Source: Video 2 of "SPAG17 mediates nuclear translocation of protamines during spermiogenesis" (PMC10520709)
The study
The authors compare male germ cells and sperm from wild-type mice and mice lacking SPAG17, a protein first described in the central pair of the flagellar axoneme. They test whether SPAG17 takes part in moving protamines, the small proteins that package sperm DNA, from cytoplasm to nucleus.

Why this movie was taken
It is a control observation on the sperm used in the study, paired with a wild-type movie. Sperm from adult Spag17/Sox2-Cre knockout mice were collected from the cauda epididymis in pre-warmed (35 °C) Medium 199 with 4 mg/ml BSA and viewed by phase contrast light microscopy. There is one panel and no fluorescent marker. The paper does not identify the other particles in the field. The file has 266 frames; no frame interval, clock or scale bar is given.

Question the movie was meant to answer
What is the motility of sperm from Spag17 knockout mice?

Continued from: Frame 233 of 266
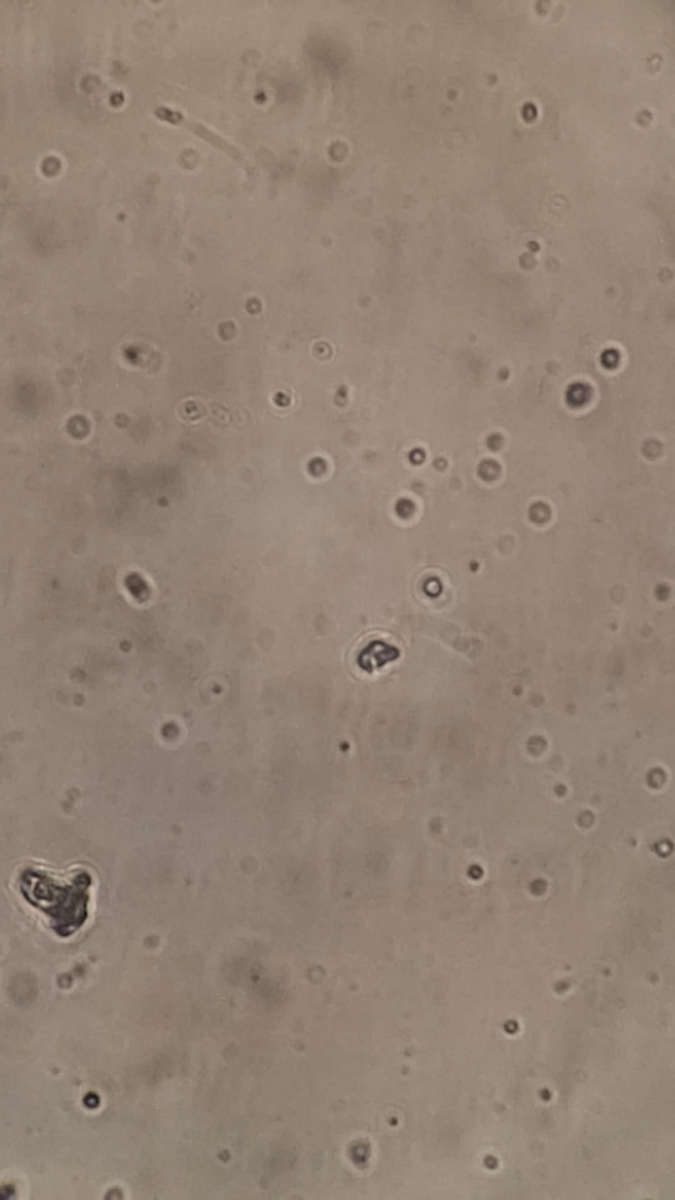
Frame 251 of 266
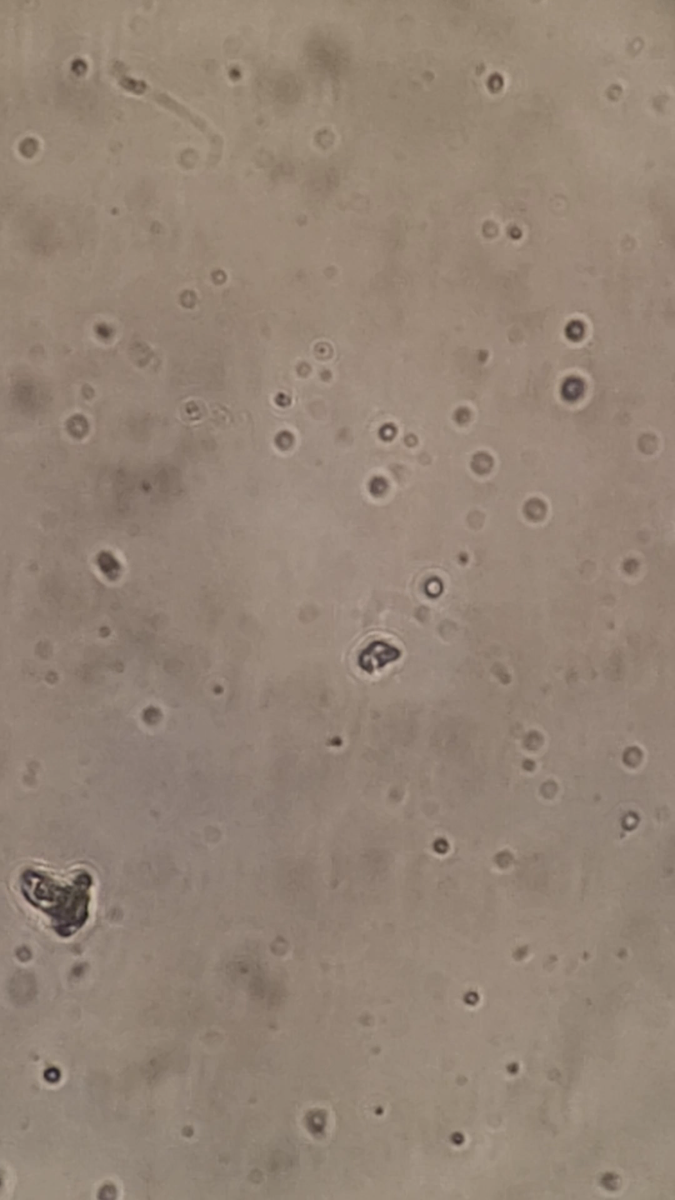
The medium still carries the second knockout sperm as a passive body. Its head and visible tail shift along the same path as the tailless dot ahead, which gains only slightly, while several tailless bodies far from it travel about as far. The distal hook of the flagellum, which had faded near the fixed blurred patch, shows clearly again as the tail moves clear and is still turned to the same side. A persistent arc and hook fit an axoneme in which dyneins generate no effective travelling wave.

The probable third sperm's filament is now very faint as it passes the small irregular mass, yet its two limbs can still be followed with the same sharp angle between them. The crossing particle has moved on, leaving two rounded bodies at the far end, still travelling with the filament. They could form a two-lobed head end, although a particle drifting in the same layer would look similar. This cell therefore still argues against a large beat, but not against small twitches.

Immotility remains well supported for one cell and is likely for this one; whether SPAG17 loss, low ATP or death causes it stays open.

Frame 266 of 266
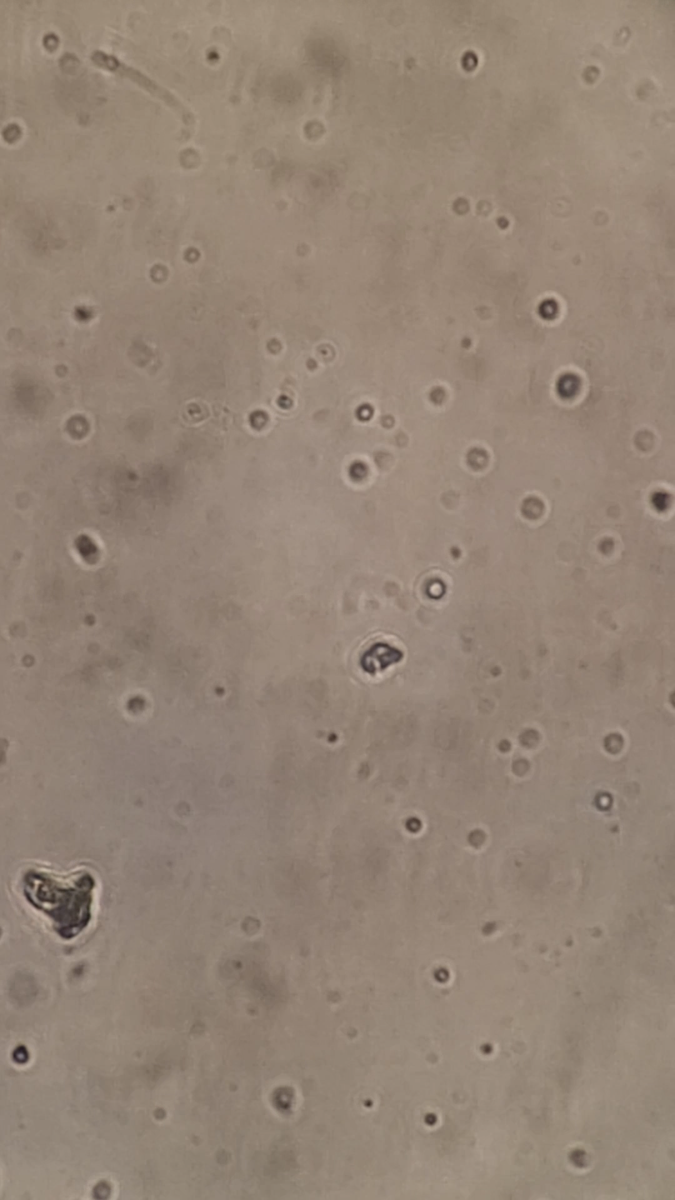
The second knockout sperm ends the movie as it entered, a passive body carried by the medium. Its head, visible tail and the tailless dot ahead shift together by almost the same amount, and tailless bodies elsewhere travel as far. The flagellum keeps its shallow arc and faint turned-aside end. Since the tail came fully into view the whole cell has turned slowly one way by about 12 degrees, head and tail together, as passive rotation in flow would do; a beat would swing the head back and forth. Its dyneins therefore produce no effective wave at this sampling. The faint angular outline drifting past the small irregular mass is the third sperm's bent filament, with its angle still held.

The movie therefore supports immotility in the few recognisable knockout sperm. Loss of SPAG17's central-pair role is a plausible cause, and sperm from these knockout mice showed no motility in earlier work (PMC5979577), but death or low ATP is not excluded. The scarcity of sperm fits the very low cauda counts reported there, although dilution of this sample is unknown. Protamine transport is not tested here, since swimming says nothing directly about nuclear packaging.

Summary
A mouse sperm swims when axonemal dyneins, fuelled by ATP, slide doublet microtubules in a sequence that the central pair and radial spokes help regulate. SPAG17 belongs to a central-pair projection, so its loss should disturb the travelling bend. No clock is given, so times are frame numbers. The knockout sperm seen here behaved as passive cargo. One drifted roughly tail-first from frame 1 until it left after frame 135. A second, present from before frame 35 to the end, drifted head-first, yet tailless bodies travelled comparable distances in the same direction, and the tailless dot ahead of it steadily drew away. The flow changed several times and the sperm followed: at frames 38 to 45 sperm and tailless bodies quickened and veered together; at frames 127 to 131 a brief jolt moved stuck bodies, sperm and dot alike; and later the sperm and tailless bodies slowed as the flow waned. The second sperm's flagellum kept its arc and hooked end, with no bend passing along it, while the whole cell turned slowly one way by about 12 degrees from frame 66 onward. A probable third sperm, a bent filament clearly seen from frame 96, kept its angle to the end.

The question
The recognisable knockout sperm showed no progressive motility and no visible flagellar beat; they drifted with the medium. Frames 77, 135, 203 and 266 show this best, because the second sperm keeps its shape alongside drifting tailless bodies. In frames 1, 77 and 135 the first sperm faces the opposite way round, along a similar path. The paired wild-type movie shows what was lost: its field is crowded with sperm, and many flagella change shape from one frame to the next, whereas the second knockout tail stays closely alike over several frames. The movie answers the question partly: immotility is clear for one cell and likely for the other two. It agrees with an earlier report of no motility in sperm from Spag17 knockout mice (PMC5979577). It cannot give the percentage motile or exclude tiny twitches, and it cannot separate an axonemal defect from death or low ATP.

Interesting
First, the second and third sperm each hold one tail shape with the far part turned aside. The flagella may be stiff, or badly built. In earlier work the knockout's testis axonemes mostly kept nine doublets and a central pair, but outer dense fibres and fibrous sheath were not observed and sperm tails were short (PMC5979577), so immotility could come from failed flagellar assembly as well as lost central-pair control. Confidence is high for the held shape of the second sperm, moderate for the third, low for the cause. Viability dye, ATP measurement, reactivation of demembranated sperm with ATP and electron microscopy would separate these.

Second, the head end of both the first and second sperm looks two-lobed rather than clearly hooked (frames 96, 135 and 203), and the third may be similar. They could be misshapen, carry retained cytoplasm or have a particle attached; an edge-on view is also possible. Irregular heads without a hook are reported in this knockout (PMC5979577). Confidence is low to moderate. DNA and acrosome staining at high magnification, with many cells scored, would test this.

Third, tailless round bodies far outnumber sperm throughout, in contrast to the wild-type field. Immature germ cells shed from the testis, or detached droplets, would suggest disturbed sperm production; earlier work found cauda counts of about 0.01 against 5.7 million per ml in wild type, with spermatid-stage defects and cell debris in the epididymis (PMC5979577). Dilution here is unknown. Confidence is high for the imbalance, moderate that it reflects poor production, low for what the bodies are. DNA and germ-cell marker staining, with counts against wild type, would identify them.

